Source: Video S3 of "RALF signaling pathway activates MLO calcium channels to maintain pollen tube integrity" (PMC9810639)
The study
The authors ask how RALF4/19 peptides, which pollen makes itself, and the receptor-like kinases acting with them relate to calcium signals in Arabidopsis thaliana pollen. They image calcium in wild-type and mutant pollen and test candidate calcium channels in cultured mammalian cells.

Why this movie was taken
It is the wild-type reference (label "WT") for the germination assay, in which mutants of the pathway are filmed the same way. The pollen carries the calcium sensor GCaMP6s under the Ubiquitin 10 promoter (green, brighter when cytosolic calcium rises). Grains were spread on agarose germination medium and imaged on an inverted fluorescence microscope with a 20x objective. Single panel, one pollen grain; no treatment is added. The printed clock runs from 00:00 to 49:30 over 100 frames, read as min:s, so about 30 s per frame; clock zero may not be the start of incubation. No scale bar in the frames.

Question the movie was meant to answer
Does cytosolic calcium change in a wild-type pollen grain during germination, and if so, when and where?

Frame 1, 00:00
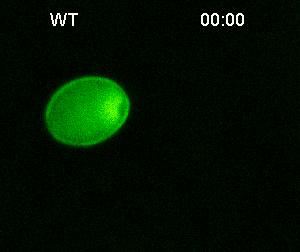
The pollen grain is a large vegetative cell that carries two sperm cells inside a tough, patterned wall. Once hydrated, it must choose one site, usually an aperture, soften the wall there and direct secretory vesicles to it, so that turgor can push out a tube. In other work, cytosolic calcium rises at this site before and during emergence, helping to organise actin and exocytosis. Pollen also secretes RALF4/19, which bind receptor-like kinases at its own surface (ANX and BUPS in earlier studies of tube integrity). The experiment asks whether calcium changes accompany germination, and this untreated wild-type grain sets the normal pattern.

At clock zero the grain looks hydrated, being plump and oval, but has not germinated: its outline is smooth and no tube has emerged. Calcium already appears uneven, with GCaMP6s brightest in a patch just inside one end and moderate elsewhere. This may mark the future germination site, but a single-wavelength sensor also brightens where cytoplasm is thicker or sensor more abundant, for example around the vegetative nucleus. Changes over time should help separate these. The thin rim is probably cortical cytoplasm plus wall autofluorescence, so I would not read it as calcium.

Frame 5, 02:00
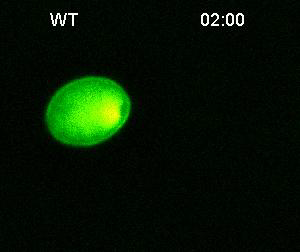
The grain fires a calcium transient that begins at one end and spreads through the cell. Its resting patch only wavered slightly until 01:00, then GCaMP6s there jumped to its brightest by 01:30. By 02:00 that peak had eased while the middle of the grain brightened, leaving the opposite end lowest. A jump within 30 s, with the outline unchanged, is too fast for new sensor synthesis and points to calcium rather than thicker cytoplasm, although the fainter resting patch could still partly reflect sensor distribution.

Probably calcium channels opened locally, in the plasma membrane or internal stores, and calcium then diffused inward, perhaps amplified by further release; 30 s sampling cannot separate these. Pumps and buffers would explain the easing at the source. A dim cap lies between the bright zone and the wall, perhaps organelle- or vesicle-packed cytoplasm that excludes sensor. No tube has emerged, so this end is only a candidate germination site.

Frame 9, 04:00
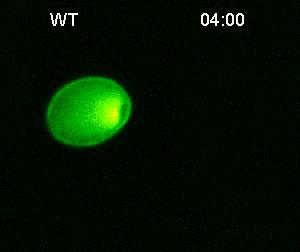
The grain raises calcium a second time at the same end, then clears most of it from the cell body while the pole keeps a good share. GCaMP6s in the polar patch rebounds to a sharp peak at 02:30, so the easing at 02:00 was a dip between pulses, not the end of the response. The signal then falls throughout to 03:30, when the pole levels off. By 04:00 the middle and far end are nearly back to their starting level, but the patch remains clearly brighter than at clock zero. Bleaching would not explain the rebound.

This pattern suggests that local channels reopened and then partly closed, while pumps returning calcium to stores or out of the cell outpaced entry in the body. The lasting patch probably reflects continuing local influx, plus some uneven sensor. Repeated firing at one pole strengthens it as the candidate germination site.

The dim cap persists beyond the patch. It could be vesicle-packed cytoplasm, or new inner wall being laid down, which would contain no sensor; this movie cannot tell. No tube has emerged.

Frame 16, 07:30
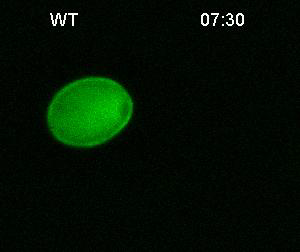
The grain holds calcium high at the same pole for about three more minutes, sends one more rise inward, then lets it all collapse. GCaMP6s in the patch strengthens modestly to 05:00, and 30 s later the middle of the grain brightens while the patch begins to ease, the same pole-then-body order as at 02:00. The patch declines from 06:00 to 07:00 and is almost gone by 07:30, with its steepest loss in the last 30 s. The rim stays sharp and nearly constant, so bleaching or focus drift is unlikely.

Calcium diffuses away and is pumped out continuously, so the plateau probably needed sustained local entry or release. The collapse suggests those channels closed while pumps kept working. It also answers the question of uneven sensor: most of the lasting patch was calcium, with only a faint gradient now left.

The dim cap persists without the bright patch beside it, so it is a real sensor-poor region, though still vesicles or wall. The outline has not bulged: this polar calcium episode has ended without a tube emerging.

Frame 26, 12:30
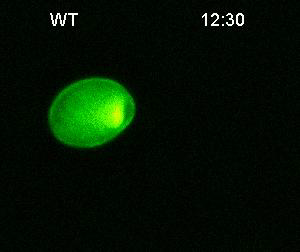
The grain restarts calcium signalling at the same pole after a brief quiet period. GCaMP6s becomes nearly even by 08:30, so even the gradient left at 07:30 was mostly calcium rather than uneven sensor. A small polar spot returns at 09:00 and stays weak until 11:00. It then jumps into a strong patch by 11:30, which intensifies and spreads inward by 12:30, while the far end rises only slightly.

The slow start and abrupt rise suggest a few channels reopening, then many together, perhaps through positive feedback. Return to one place implies that the pole keeps its signalling machinery between episodes; RALF receptors could be part of it, but this movie does not show them.

Calcium is highest right against the dim cap, with a sharp edge there and a gradual fall inward, as expected if it enters at that boundary. The cap has not clearly thickened, but it stays dim when calcium is low and when it is high. In other work Arabidopsis pollen lays down a plaque of callose, pectin and cellulose at the germination site (PMC5225640), so new inner wall is a good candidate, though vesicle-rich cytoplasm is not excluded. The pole has bulged outward very slightly, by about 1% of the grain's length, but no tube has emerged.

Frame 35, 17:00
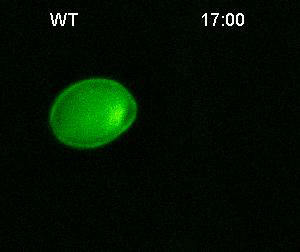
The grain lets its second polar calcium episode wind down slowly instead of switching it off. GCaMP6s in the patch peaks at 13:00, falls clearly by 13:30 to 14:00, then declines more gently, with a small rebound at 16:30. By 17:00 the patch is smaller and weaker but still stands above the rest of the cell. The middle loses its earlier brightening and the far end slips back to its resting level, so calcium is again confined to this pole.

GCaMP6s releases calcium within seconds, and this grain cleared most of its earlier patch in about 30 s. A decline over four minutes therefore suggests that entry or release continues but weakens, perhaps as calcium itself inhibits the channels, while pumps keep the signal local. Slower pumping could contribute, and the movie does not identify the channels.

The dim cap still separates the patch from the outer rim, with no clear thickening since 12:30. This episode peaked lower than the first and spread less far into the grain. No tube has emerged, so neither episode has been followed by visible outgrowth so far.

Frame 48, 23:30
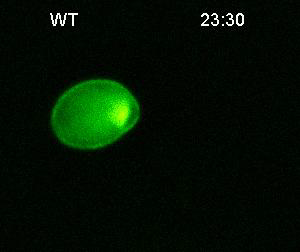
The grain shuts off its second polar calcium episode and starts a third at the same site. GCaMP6s in the patch rebounds at 17:30, holds to 18:30, then nearly evens out with the rest of the cell by 19:00. The slow decline was therefore not the ending, which was a collapse within 30 s like the one at 07:30. The gradient returns faintly by 20:00 and builds gradually, with its steepest step at 23:00, to a compact, intense patch at 23:30, while the far end stays dim.

Strong rises near 01:30, 11:30 and 23:00, and collapses at 07:30 and 19:00, suggest a slow cycle of roughly ten to twelve minutes. Channels may open, become inhibited and recover while pumps clear calcium or stores refill, though three episodes cannot prove a regular rhythm. In other work Arabidopsis pollen also shows calcium oscillations before germination, mediated by the osmosensing channels OSCA2.1 and OSCA2.2 (PMC11136663).

The patch now sits slightly nearer the pole, and the wall there looks more pointed, with a flattened flank. The grain may be starting to yield to turgor at this site, consistent with approaching germination, but no distinct tube has emerged.

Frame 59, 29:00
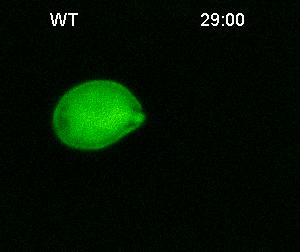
The grain germinates: its protoplast pushes through the dim cap and begins a tube at the pole where calcium fired three times. Calcium first spreads inward, with the middle brightening at 24:00, then withdraws to the pole. GCaMP6s in the patch dips slightly near 25:30 and broadens inward again by 27:00. Between 27:00 and 27:30 the wall abruptly comes to a point and cytoplasm appears inside the cap; by 28:00 a narrow tongue crosses it, and by 29:00 it is a short, blunt protrusion. This confirms the pole as the germination site.

The cap now flanks the neck as two dim pockets. Being pierced rather than carried forward favours inner wall, probably softened locally until turgor broke through, over vesicle-rich cytoplasm.

As the tube emerges, calcium stops being polar: the patch fades while the middle and far end brighten. The whole grain brightens only modestly and remains below its 24:00 level, so spreading of polar calcium by diffusion and cytoplasmic flow may account for much of this. Added entry, for example through stretch-sensitive channels, is possible but not required. The protrusion carries signal but is no brighter than the grain body, so a tip-focused gradient is not yet evident.

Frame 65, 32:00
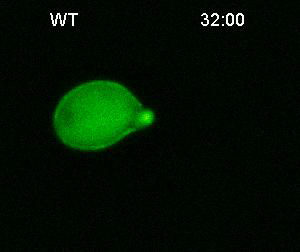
The young tube takes over as the grain's calcium hotspot, so the signal that marked the germination pole now sits in the growing tip. GCaMP6s in the grain body falls from its 29:00 high, while the tip flashes at 30:00, fades by 30:30 to 31:00, then climbs to its brightest by 32:00 as the protrusion lengthens into a rounded knob. The knob is much thinner than the grain, so thickness cannot explain its brightness, and the rise and fall within a minute argues against sensor build-up.

Calcium channels are probably now active in the tip membrane, while pumps clear the body. In established pollen tubes, tip calcium helps guide actin and vesicle fusion, which supply new wall and membrane. The grain body brightens briefly at 30:30, just after the tip flash, but it does so in its middle and far end as well as behind the neck, so this need not be calcium arriving from the tip. The pulses are now closer together than the earlier episodes of ten minutes or more, but 30 s sampling cannot show whether calcium leads or follows growth.

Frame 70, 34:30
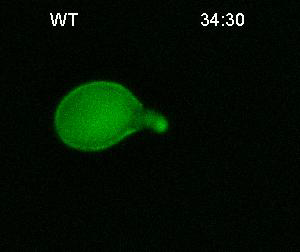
The young tube now elongates steadily while its tip calcium rises and falls. GCaMP6s peaks at 32:30, so the 32:00 signal was not yet the maximum. It then fades to a trough by 34:00 before a compact spot returns at the apex by 34:30, giving roughly two minutes between peaks. Channels at the tip probably close or become inhibited, pumps clear the calcium, and the channels reopen; slight focus changes could add to the dimming.

The tip keeps advancing through the trough, so extension does not need peak calcium at every moment. Vesicles already delivered, a wall already loosened and continuing turgor could carry it forward between pulses.

The tube also bends, and the new spot lies at the apex on the side toward which it turns. Calcium may bias vesicle fusion there, but it could equally follow a growth zone that has already shifted. The grain body brightens slightly at 33:30 as the tip fades, which only weakly supports inward spread.

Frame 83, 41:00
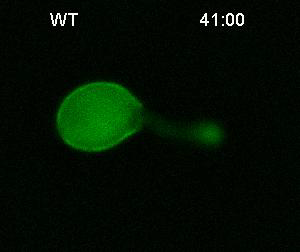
The pollen tube keeps growing from its tip, with calcium still pulsing at the apex. GCaMP6s at the tip is high at 34:30, 36:00 to 36:30, 38:30 and 41:00, and low at 35:30, 38:00 and 40:00, so the roughly two-minute rhythm persists. The tube drifts out of focus, which probably lowers the later peaks, but steady drift would not make the signal return repeatedly. Channels at the apex probably keep reopening while pumps clear calcium behind them, leaving the shank dim.

The tube roughly triples in length, from about a third of the grain's length to about one, and its advance nearly doubles in speed after 38:00 although the visible peaks are no stronger. Faster growth may reflect better vesicle supply and a more extensible tip wall rather than larger calcium peaks.

The tip also turns back from its earlier bend, so the off-centre spot at 34:30 did not set a lasting direction. The grain body shows no comparable pulses: calcium signalling now centres on the tip.

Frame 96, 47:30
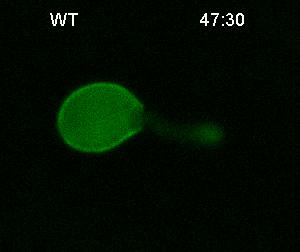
The pollen tube stops advancing soon after 41:00, yet its apex keeps firing calcium, at first faster than before. GCaMP6s at the tip almost vanishes by 42:00, flashes at 42:30, vanishes at 43:00, and flashes again at 44:00 before collapsing by 44:30. Peaks at 41:00, 42:30 and 44:00 are thus only about a minute and a half apart. The next rise is slower: it starts at 45:30 and holds a moderate plateau from 46:00 to 47:30. Channels probably still reopen at the apex while pumps clear the calcium.

The tip adds a little length to 41:30, then holds its place. The blurred apex gets no more blurred after that, as would be expected if it were growing steadily out of the focal plane, so a real stall is likely though not proven. In other Arabidopsis tubes, growth arrest comes with frequent, high-amplitude tip calcium spikes and lower baseline calcium (PMC5853864). Calcium pulses alone are then not enough to drive extension; vesicle supply or wall loosening may fall short. The apex shows no sign of bursting.

The grain body dims by about a fifth between 41:30 and 43:00, then levels off while the rim hardly changes. This step fits a drop in resting calcium better than gradual bleaching.

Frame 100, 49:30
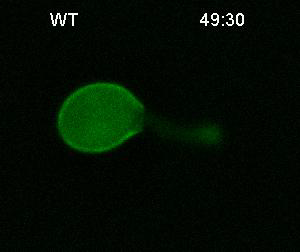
The stalled tube fires one more calcium pulse at its apex without visibly lengthening. GCaMP6s at the tip dims at 48:00, recovers by 48:30, stays raised at 49:00 and fades again by 49:30, while the grain body barely changes. Channels at the apex probably reopened briefly before pumps cleared the calcium. Since the stall, sharp flashes have given way to gentler, longer rises, so the tip pulses are irregular rather than keeping one period.

The tip has now held its place for about eight minutes while pulsing, which strengthens the case that calcium oscillation and extension can separate, although growth out of the blurred focal plane is not fully excluded. The tube has not burst.

Overall, this wild-type grain raised calcium repeatedly at the future germination pole, lost that polarity as calcium evened out through the grain at emergence, then moved its pulses to the tube tip. That order suggests a role for calcium in germination but cannot prove cause or RALF involvement; the mutant comparisons must test those.

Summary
A pollen grain germinates by softening its wall at one site, directing secretion there and letting turgor push out a tube. This grain repeatedly raised calcium just inside one pole, with GCaMP6s rising strongly near 01:30, 11:30 and 23:00. It cleared the first two episodes almost completely by about 08:30 and 19:00, so the patch was mostly calcium rather than uneven sensor. After polar surges the middle of the grain brightened within about a minute (02:00, 05:30, 12:30, 24:00). Channels probably opened locally while pumps returned calcium to stores or out of the cell.

The pole became more pointed by 23:30, during the third episode. The wall gave way abruptly at 27:30, cytoplasm had crossed the dim cap by 28:00 and formed a blunt tube by 29:00, as the polar patch faded and calcium evened out through the grain. From 30:00 the main pulses moved to the tube tip, recurring roughly every two to two and a half minutes while the tube lengthened. Soon after 41:00 the tube made no further visible advance, but its tip kept pulsing: first about every minute and a half (42:30, 44:00), then more slowly. It probably stalled, and it did not burst.

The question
Yes: cytosolic calcium changes during germination of this wild-type grain, and the movie shows when and where clearly. Calcium rises at the future germination pole long before emergence (00:00 to 07:00, 11:30 to 18:30 after a faint spot from 09:00, and from about 20:00), loses its polarity at emergence (29:00), then pulses at the tube tip (30:00 to 49:30). The near-even grain at 08:30 and 19:00 to 19:30 provides the internal comparison. The ralf4 ralf19 grain filmed the same way in this study shows no comparable polar rise in its 50 minutes.

The answer is partial beyond that. This is one grain, clock zero may miss earlier events, and a single-wavelength sensor gives no concentrations. Late tip levels are less certain because the tube is blurred. This movie alone cannot show that calcium causes germination or that RALF signalling controls it.

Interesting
1. Polar calcium came in three episodes, with strong rises about ten to twelve minutes apart; the first two ended within 30 s. This could reflect channel inhibition and recovery, or store refilling; OSCA2.1 and OSCA2.2 channels mediate pollen calcium oscillations in other work (PMC11136663). I am confident of the episodes but not of a regular rhythm. Imaging many grains faster with a ratiometric sensor, with channel or store-pump inhibitors, would test this.

2. A sensor-poor cap lay between the calcium patch and the outer rim, and the emerging tube pierced it. It is probably inner wall, perhaps the plaque of callose, pectin and cellulose known from other work (PMC5225640), though vesicle-rich cytoplasm is not excluded. I am moderately sure. Pectin and callose dyes with membrane and vesicle markers would distinguish these.

3. Tip calcium flashed faster, and the grain body dimmed in a step, as visible extension stopped, so pulses may not be sufficient for growth. Frequent tip spikes and lower baseline calcium also mark growth arrest in other Arabidopsis tubes (PMC5853864). I am sure of the pulses and fairly sure of the stall, because the tip's position and blur stayed constant. Three-dimensional imaging of calcium with wall and secretion markers would show whether growth stopped and what failed.

